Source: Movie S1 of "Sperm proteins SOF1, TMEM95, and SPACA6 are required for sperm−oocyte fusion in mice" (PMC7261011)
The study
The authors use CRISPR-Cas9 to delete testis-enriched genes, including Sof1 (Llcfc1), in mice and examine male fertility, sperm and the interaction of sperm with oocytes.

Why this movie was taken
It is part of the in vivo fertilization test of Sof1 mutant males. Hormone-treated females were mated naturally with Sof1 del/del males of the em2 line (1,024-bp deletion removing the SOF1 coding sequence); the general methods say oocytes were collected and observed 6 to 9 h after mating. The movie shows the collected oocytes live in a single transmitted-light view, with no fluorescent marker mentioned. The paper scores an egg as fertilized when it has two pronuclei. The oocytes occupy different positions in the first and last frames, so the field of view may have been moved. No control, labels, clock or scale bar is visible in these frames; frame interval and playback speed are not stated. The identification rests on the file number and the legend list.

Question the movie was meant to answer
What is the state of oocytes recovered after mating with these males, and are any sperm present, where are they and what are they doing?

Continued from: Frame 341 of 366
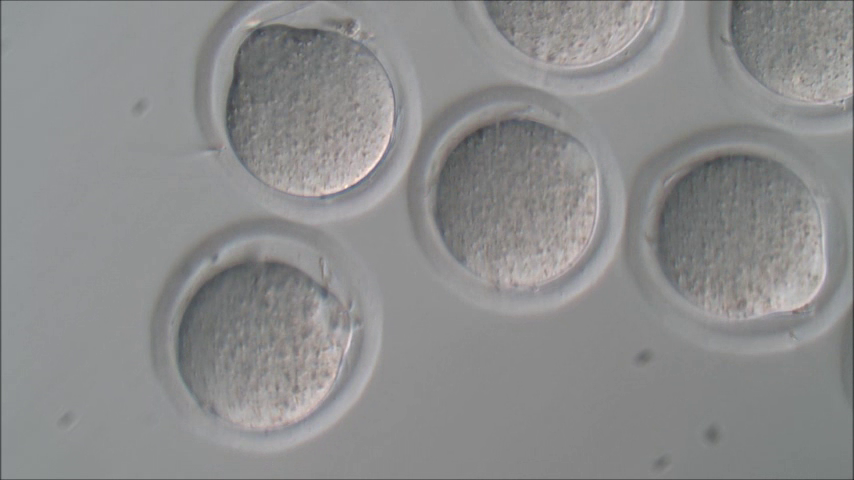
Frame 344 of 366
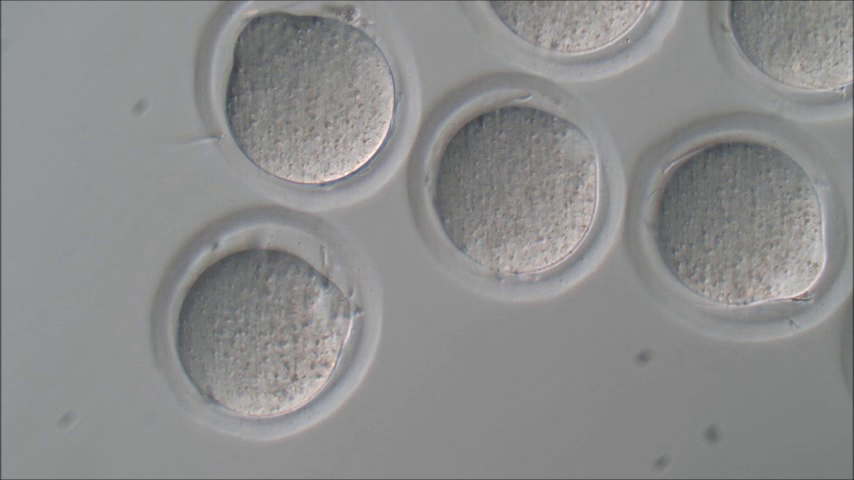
The eggs and sperm show little biological change; the dish moves one more step, blurring every egg along the same direction, then stops. The lower-left egg has turned clockwise by about 2 degrees more, close to what the residual blur allows one to see, while its neighbours have turned by less than half a degree; any push from its sperm is weak at this moment. Its shoulder rod and the cluster at its notch keep their places, and the cluster's slightly more open shape could be sharper focus rather than beating.

The clearing view also shows a thin line between membrane and zona along the upper-left egg's lower flank, a rod above the central egg, and fine lines above and below the rightmost egg, all probably sperm that crossed the zona. The line I noted above the upper-left egg's membrane is now at the edge of view and cannot be confirmed. Smooth cortical patches persist on the lower-left, central and rightmost eggs, and no pronuclear pair is evident, still fitting unfertilized metaphase II eggs without proving it.

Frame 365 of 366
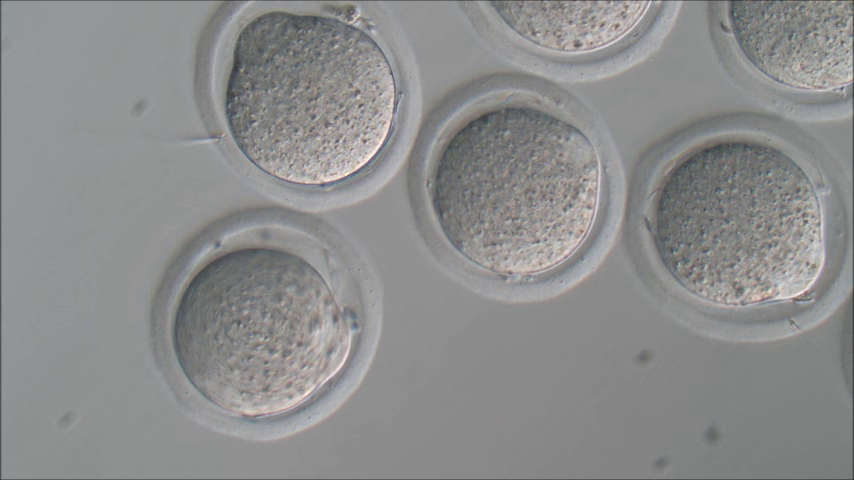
The lower-left egg is turning inside its zona again, probably pushed by beating sperm. Once the dish is still, its granules and smooth cortical patch swing steadily clockwise by about 25 degrees, smearing into circles around a sharper centre, while the upper-left and rightmost eggs do not turn and the central egg turns only about 4 degrees near the end. Neither dish movement nor refocusing would give this pattern in one cell. The notch cluster lags behind, shifting only about 8 degrees as it becomes compact and the shoulder rod fades. Most of the turn therefore carries the egg past its sperm, as if they were braced against the zona and pushing, or only loosely held on the membrane.

The other probable sperm mostly hold their places, and no egg shows two pronuclei. Motile sperm inside the zona of still-unpronucleate eggs fit a block at membrane binding or fusion. In other work, sperm lacking SOF1 bound zona-free mouse eggs as well as controls did, also when acrosome-reacted (PMC8790511), which favours fusion as the failing step. DNA staining and fusion assays would be needed to confirm this here.

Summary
A fertilizing mouse sperm crosses the zona pellucida, then binds and fuses with the egg membrane. Fusion triggers cortical granule release, completion of meiosis and two pronuclei. Here, eggs collected after mating with Sof1-mutant males stay single, granular cells, and none shows a pronuclear pair at any level sampled.

Slender bodies, probably sperm, lie inside several zonae. Over the uppermost whole egg they rearrange from frames 1 to 150, and that egg turns about 11 degrees within its zona between frames 114 and 138. The dish then moves (about frames 140–159), bringing the lower-left egg into view. Its probable sperm change arrangement between frames 191 and 332. The cell turns about 25 degrees counterclockwise over frames 240–286, about 20 degrees back by 332, and about 25 degrees further clockwise in frames 345–365, while the upper-left egg stays still outside refocusing. Beating flagella probably push it. Other sperm appear held: the upper-left egg keeps a thread on its zona throughout. Refocusing explains many other appearances and losses, and no fusion is seen.

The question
The movie answers partly. The eggs look intact and unfertilized: none shows two pronuclei, including in the sharp views at frames 1, 191 and 332, though missed planes or early stages cannot be excluded. Sperm are probably present both on the zona and in the perivitelline space, several per egg in some cases (frames 150, 191, 332). Some still move, supported best by egg turning at frames 114–138, 240–332 and 345–365. Mutant sperm therefore probably cross the zona but stall before or at fusion. The movie cannot separate failed binding from failed fusion, and without a control it cannot attribute the defect to SOF1. Other work points to fusion: SOF1 is listed among the sperm factors it requires (PMC8055269), and Sof1-null sperm bind zona-free eggs as well as controls (PMC8790511).

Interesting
First, several probable sperm share one zona. After normal fertilization, cortical granules release ovastacin, which cleaves ZP2 and slowly blocks later sperm; eggs from ovastacin-null mice hold extra sperm after mating (PMC12894720). Accumulation therefore suggests this block never formed. Some wild-type eggs also hold perivitelline sperm, 8% against 51% with Spaca6-null sperm in one IVF test (PMC7093486), so confidence is moderate. ZP2 cleavage blots, cortical granule staining and sperm counts against wild-type matings would test it.

Second, two sperm-laden eggs turn as whole bodies, and the lower-left one reverses. The looped sperm on the uppermost egg is largely carried with it, as if attached to the membrane. The lower-left egg's sperm cluster instead stays or lags while the cell turns past it, as if braced against the zona. I am confident that the cells turn, less so about the cause. High-speed imaging with labelled sperm heads, and washed zona-free eggs, would test attachment.

Third, smooth, granule-poor cortical patches persist on several eggs, beside a notch in the lower-left one. They could overlie metaphase II spindles, supporting arrest, or be fertilization cones. Confidence in the spindle reading is moderate; DNA and tubulin staining would decide, and preloading eggs with Hoechst would reveal dye transfer to any fused sperm.

